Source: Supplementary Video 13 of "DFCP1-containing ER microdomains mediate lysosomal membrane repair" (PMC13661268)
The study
The authors damage lysosomal membranes in cultured human cells, mostly with the drug LLOMe, which acts rapidly and specifically on lysosome membranes. They ask how the endoplasmic reticulum (ER) and the protein DFCP1 behave after the damage. DFCP1 is an ATPase with an ER-targeting domain and two domains that bind the lipid PI3P; it was known earlier from work on autophagosome formation.

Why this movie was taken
To follow DFCP1 and the ER together in a living cell. U2OS cells lacking their own DFCP1 stably express DFCP1 tagged with mNeonGreen (green) and were transfected for 24 h with HaloTag-SEC61β, an ER marker (grey). Lysosomes are not labelled. Imaging started right after 250 µM LLOMe was added. Single panel, a small cropped region; 25 frames, 6.09 s apart; the printed clock runs from 0.00 to 146.16 (seconds). Scale bar 1 µm.

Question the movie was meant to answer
Where is DFCP1 relative to the ER after LLOMe is added, and do its amount, shape or position change over time?

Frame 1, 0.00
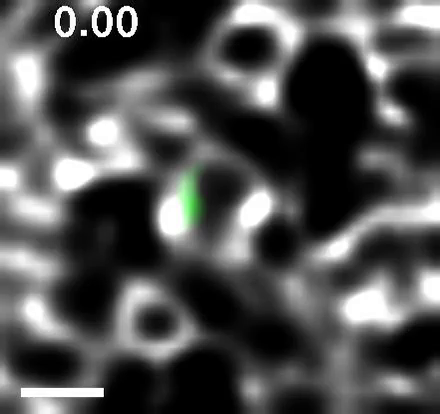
The ER is a continuous network of tubules and sheets, outlined here by SEC61β, that threads between the other organelles and touches many of them, lysosomes included. Those contacts normally pass lipids and signals. LLOMe accumulates in lysosomes and is converted there into membrane-disrupting polymers, so the cell must quickly seal or remove leaking lysosomes; other work shows that ER contacts supplying lipid are one repair route [PMC7617826]. DFCP1 can bind ER membrane and PI3P, a lipid made on endosomes and also on the ER patches where autophagosomes form [PMC10329651], so it could work where ER meets a PI3P-bearing membrane or on a PI3P-rich patch of the ER itself. With endogenous DFCP1 absent, the tagged protein is the only DFCP1 in these cells, and the movie asks where it sits as damage develops.

At the start, DFCP1 is already concentrated in one short arc, roughly 0.7 to 0.8 µm long, with none visible elsewhere on the ER in this crop. The arc lies within an ER loop, between a dense ER patch and an unlabelled space about half a micrometre across. Whether it also extends over the patch cannot be told, because the ER there is at full display brightness and would hide it. The space is lysosome-sized, so a lysosome probably fills it, though an endosome or plain cytosol is possible. Companion whole-cell recordings show DFCP1 spots before LLOMe is added, so this arc may have been there beforehand rather than being an early damage response.

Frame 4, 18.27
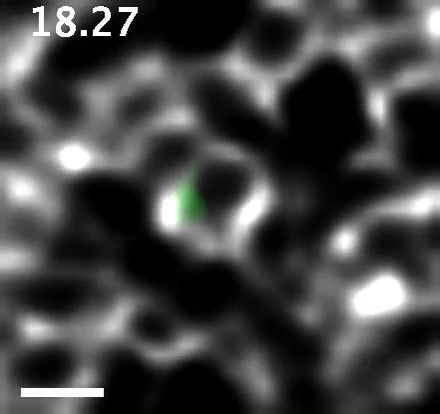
The ER keeps hold of this compartment while the network around it rearranges. Within 12 s the ER closes in beneath the unlabelled space, turning patches on either side into a nearly continuous cup, and at 18 s the loop still surrounds it. Over the same seconds, a neighbouring ER ring opens and loses its outline, the ordinary fast remodelling of ER tubules, although some of it may be membrane leaving the focal plane. A loop that outlasts such turnover is probably tethered to an organelle inside, which strengthens the case that the space is not just cytosol.

DFCP1 stays on the same side of the loop and does not follow the ER around the bottom of the cup, so ER membrane alone does not set its position. A local cue probably does, perhaps PI3P on the enclosed organelle or on that one patch of ER; in a companion recording, blocking the PI3P-making kinase VPS34 prevents most DFCP1 spots from appearing after LLOMe. The arc has become a dimmer wedge, broader at one end. The ER across the whole field is also dimmer at 18 s, so a slight focus change may account for the fading, and the dense ER patch still hides any DFCP1 lying over it. There is no sign of further recruitment yet.

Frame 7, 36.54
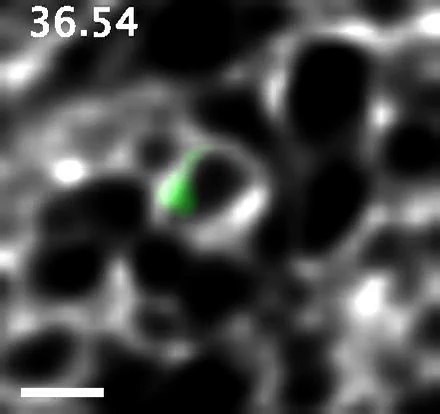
DFCP1 holds its place at the compartment and now reaches further around it, as expected if the protein binds a patch of membrane that follows the organelle's curve. From 24 s on, a thin tail runs from the wedge up along the rim of the unlabelled space, taking the whole structure to about 0.9 µm. At 36 s the broad end overlaps the ER patch it had seemed to lie beside. The overlap becomes visible just when the ER signal drops below full display brightness, so DFCP1 may have covered part of this patch from the start. Overlap suits a protein with both ER- and PI3P-binding domains at a contact, but the two membranes could simply be stacked in depth.

DFCP1's brightness rises and falls between frames, so the dimming at 18 s was not a trend. With the hidden part allowed for, its total has not clearly changed since the start: this is a change of shape, without proof of recruitment.

The surrounding ER keeps remodelling: a long strand nearby disappears, and neighbouring tubules merge into a softer patch, which a slight loss of focus at 36 s may exaggerate. The loop survives all of this, which strengthens the case for tethering to something inside, still unidentified.

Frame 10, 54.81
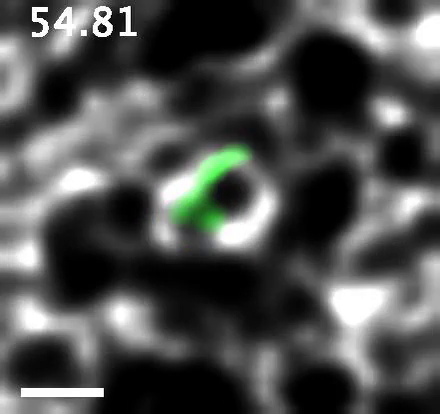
DFCP1 accumulates on the compartment as it spreads around it. The tail along the upper rim brightens by 42 s, reaches across the top of the unlabelled space by 48 s, and at 54 s is thick and the brightest part. At the other end, a short foot appears at 54 s and touches the end of the ER cup. The structure is now about 1.3 µm long and follows roughly half the rim, and the DFCP1 signal in this plane has more than doubled since 36 s. The original broad end dims somewhat, but shifting the protein already visible could not supply that gain. New binding from the cytosol or nearby ER, perhaps as PI3P spreads, is the simplest explanation; in a single optical plane, more of the coat rising into focus could add to it.

The nearly continuous ER cup has opened beneath, and DFCP1's lower end lies at that gap. By 48–54 s DFCP1 partly overlaps the dense ER patch as well as lining the enclosed space, and the brightest ER still hides whatever lies over it. DFCP1 is therefore at the ER–organelle interface, but which of the two membranes carries it cannot be read from this edge.

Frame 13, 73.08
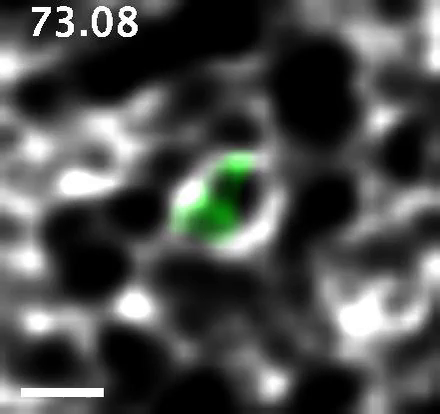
DFCP1 stops accumulating in this plane and is rearranged over the compartment instead. At 61 s it forms a nearly straight, bright bar, with a faint foot splayed from its lower end. By 67 s that end hugs the tip of the dense ER patch, and DFCP1 fills in toward the foot. At 73 s a bright cap remains at the top, the stretch between has faded, and a broad, dimmer patch spans the gap between the ER patch and the lower cup. The summed signal levels off from 61 to 73 s and the length holds near 1.4 µm, so this step is redistribution or turning rather than further recruitment.

The broad patch is probably DFCP1-coated membrane coming to be seen partly face-on. A curved patch or a flat disc that had been edge-on as the bar would look like this as it tilts, and so would DFCP1 spreading sideways. A second small vesicle in the loop is also possible.

The ER draws a more complete outline: membrane appears outside the DFCP1 cap at 67 s and persists, thinner, at 73 s. Much of the DFCP1 now lies inside an elongated ER loop, still consistent with a contact site.

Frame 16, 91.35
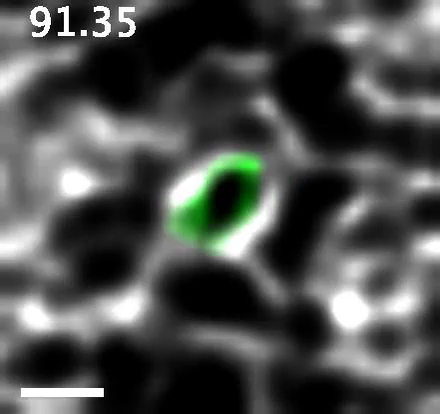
DFCP1 now encloses the compartment, opening from a one-sided patch into a closed ring. At 79 s it appears along the inner face of the ER cup, on the side that was bare at 73 s, and a dim rim already links both sides around a small opening. By 85 s the opening is wider, and at 91 s the interior has cleared completely, with the ring brightest at its upper cap and broadest at the lower end. The structure widens much more than it lengthens, ending about 1.5 µm long, and its summed signal fluctuates without a clear rise, so ring formation needs no large new recruitment here.

Two readings fit. DFCP1 may spread onto the far side of the organelle, or a flat ring first seen edge-on as a bar may tilt to face the viewer, which would also keep the original side labelled. In a companion recording with LAMP1, a DFCP1 bar beside LAMP1-positive membrane becomes a ring and later looks like a bar again, so turning is a real possibility.

ER flanks the ring on both long sides, with tubules linking it to the wider network, as expected for an extended contact. The single interior argues against two vesicles. A DFCP1-coated damaged lysosome fits, but in starved cells DFCP1 spots open into similar ER rings, omegasomes, over about 100 s [PMC10329651]; shape and speed alone cannot separate them.

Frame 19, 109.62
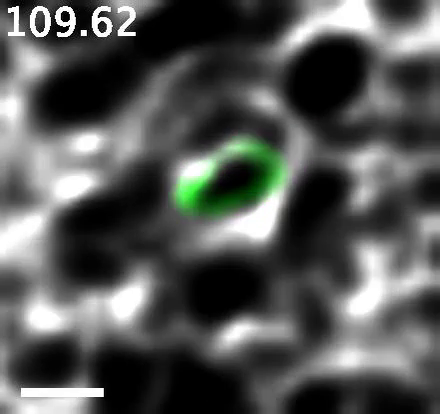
DFCP1 now keeps a closed ring around the compartment instead of extending further. The ring persists in every frame from 91 to 109 s, even as its long axis swings toward a flatter angle, so it is a stable structure and not a one-frame view. One optical plane cannot say whether it is a section through an organelle coated all over or a flat hoop seen face-on. By 97 s the broad lower end has tightened into the rim. The outer length stays near 1.5 µm and the interior remains dark, so expansion has largely paused.

DFCP1 within the ring is still uneven: the lower-left end, beside the dense ER patch, matches the upper cap by 97 s and is the brightest region at 103–109 s. Exchange, lateral movement or rotation could each do this.

The ring shifts about 0.3 µm in the single step to 97 s, leaving a gap between its lower-left end and a faint ER arc, while ER stays close along both flanks. The ER then turns with it, the lower cup gathering into a thick wedge while the opposite patch shortens. Staying near both sides suggests tethering, but the ER leaves part of the rim uncovered, so DFCP1 does not simply trace SEC61β-rich ER.

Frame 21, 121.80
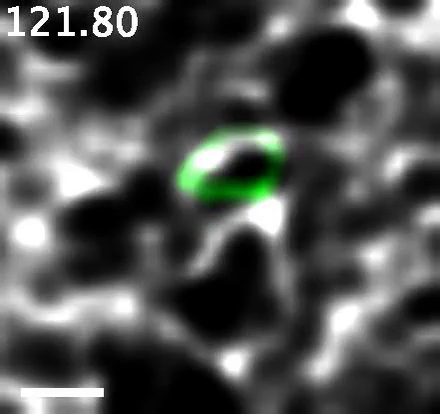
DFCP1 keeps its closed ring while the ER's contact with it is reorganised, so the coat can outlast changes in the ER beside it. At 116 s the ER forms a long band along the upper flank and a thick wedge along the lower one. The ring between them looks narrower and tapered, but SEC61β is brighter across the whole field in this frame and hides part of both rims, and the dark interior has not shrunk, so a squeeze of the organelle is not shown. By 122 s the wedge has shrunk to a compact junction touching one corner of the ring, with two tubules diverging from it. Most of the lower rim has lost its ER border yet stays labelled. The DFCP1-free interior is now almost twice as large at nearly the same ring length, so the ring has opened out across its short axis, through rounding or through tilting toward the viewer.

On the upper flank, ER now lies just inside the DFCP1 rim, so its position relative to the rim is not fixed. ER may be crossing above or below a lysosome, or sitting within an omegasome-like structure; movement between exposures of the two channels could also shift them.

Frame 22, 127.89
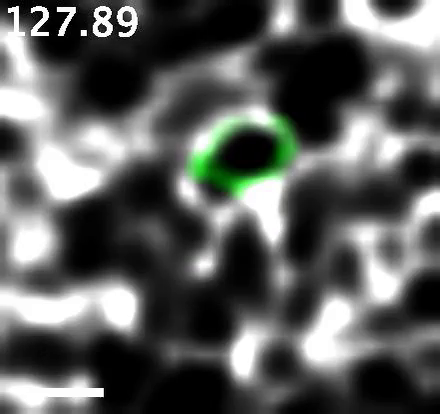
DFCP1 stays on the compartment's rim as a closed ring, and the ER regains contact along much of its outside. The ring keeps about the same size and oval shape, roughly 1.45 by 0.9 µm, and its interior is clear of both markers. The ER that lay just inside the upper rim at 122 s now overlaps that rim or borders its outer edge. That inner position was therefore brief, which favours ER crossing over the organelle, or movement between exposures, over a stable ER sheet within an omegasome-like structure.

Below, the ER junction broadens from one corner into a wedge pressed against roughly half a micrometre of the lower rim. It keeps contact although the ring moves about 0.2 µm in this step, so the two are at least moving together. Another ER strand curls near the lower-left end, and a faint tubule reaches the opposite flank. DFCP1 also coats the upper-right rim, where little ER is visible, so SEC61β-rich ER alone does not define its position. PI3P is the likely cue, on the enclosed membrane or on a thin ER subdomain that SEC61β shows poorly. A companion recording shows that DFCP1 lacking its ER-targeting domain hardly collects after LLOMe, so a missing ER signal does not mean ER binding is dispensable. The amount of DFCP1 in this plane is unchanged from 122 s.

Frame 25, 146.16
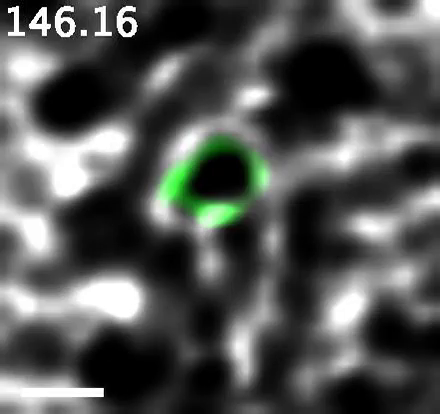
DFCP1 still encloses the compartment, and the ER now wraps more of it even as the whole assembly drifts nearly half a micrometre. From 134 s, ER borders the upper-right rim that was mostly bare, forming an almost continuous outer band over the top. The ER wedge below thins to a tubule that draws away from the ring by 140–146 s, so it was not a lasting tether; contact shifts to another tubule beneath the lower rim. The ring itself rounds, its short axis growing from about 0.9 to 1.05 µm while its length hardly changes, either because the organelle rounds up or because the ring turns to face the viewer.

DFCP1 gathers into brighter segments at the lower-left, bottom and, by 146 s, the side where another tubule approaches. The bottom and side segments overlap ER signal, suggesting that contacts locally concentrate DFCP1, though stacked membranes could look the same. The dimmer DFCP1 between them keeps the ring closed.

Over the movie, DFCP1 has gone from a short arc to a ring that persists for at least 55 s beside changing ER. Its signal in this plane is now three to four times that at 36 s, two moments when bright ER hides little of it, so recruitment is likely, with focus as the main alternative. PI3P probably holds it there, on the organelle or on a patch of ER, but neither that nor a lysosome inside is shown here.

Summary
The ER touches many organelles and can deliver lipids to damaged lysosomes, as other work shows [PMC7617826]. DFCP1 binds both ER membrane and PI3P, so it could act where the ER meets a PI3P-bearing organelle or on a PI3P-rich patch of ER. At 0 s, DFCP1 is a 0.7–0.8 µm arc within an ER loop around an unlabelled, lysosome-sized space. The loop survives while neighbouring ER remodels within seconds, suggesting a tethered organelle inside. DFCP1 then goes through two phases. From 36 to 61 s it accumulates: the structure lengthens to about 1.4 µm along the rim, and its signal in this plane rises more than twofold. From 61 to 91 s it opens: the signal first levels off and then fluctuates, the bar broadens, a dim closed rim appears at 79 s, and the interior is clear by 91 s. The ring, about 1.5 µm long, persists to 146 s while it turns and becomes rounder. ER contacts on its outside form, shrink and re-form throughout. PI3P, on the enclosed membrane or on an ER subdomain, best explains why DFCP1 stays when individual ER contacts do not.

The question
The movie answers this partly. Position is clear at the level of the compartment: DFCP1 lies beside the ER and partly overlaps it, around one organelle-sized space, rather than along the whole network (0, 36, 91 and 146 s). The sharp edge between DFCP1 and the brightest ER is not evidence of separation, because ER at full display brightness hides any DFCP1 over it. Shape change is also clear: an arc (0 s) becomes a wedge with a tail (36 s), then a bar (61 s) and a closed ring (79–146 s). Amount probably rises: between 36 and 146 s, when bright ER hides little, DFCP1 signal in this plane increases three- to fourfold, though one optical plane cannot exclude a focus contribution. The movie shows one structure, without a lysosome marker, pre-drug frames or an untreated control, so it cannot show that LLOMe caused the change or that DFCP1 encircles a lysosome. Companion recordings help: DFCP1 forms a similar ring against LAMP1-positive membrane. DFCP1 spots exist before LLOMe and multiply within minutes after it, but hardly do so when VPS34 is inhibited or the ER-targeting domain is removed.

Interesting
1. DFCP1 extends from one patch instead of appearing all around the rim, and most of its gain comes in about 25 s (36–61 s), before the ring opens. A local PI3P source, perhaps at an ER contact, could seed it. Confidence is moderate, because focus could contribute. Fast volumetric imaging with PI3P and lysosome probes and photobleaching of DFCP1 would test this.

2. The DFCP1 coat outlasts individual ER contacts: the lower rim stays labelled at 122 s after most of its ER border withdraws. At 146 s, bright segments overlap or adjoin ER, so contacts may concentrate DFCP1. Because DFCP1 without its ER-targeting domain hardly collects in a companion recording, thin SEC61β-poor ER may remain under the coat. Confidence is moderate for persistence and low for concentration. A second ER marker with simultaneous two-colour imaging would separate these.

3. The ring's short axis grows from about 0.9 µm at 91 s to 1.05 µm at 146 s, and its DFCP1-free interior more than doubles in area at nearly constant length. The enclosed organelle may be swelling, or a flat ring may be turning to face the viewer; the companion LAMP1 recording shows a bar become a ring and then a bar again. Confidence in swelling is low. Volume measurements with a lysosomal membrane marker, with and without osmotic change, would test this.

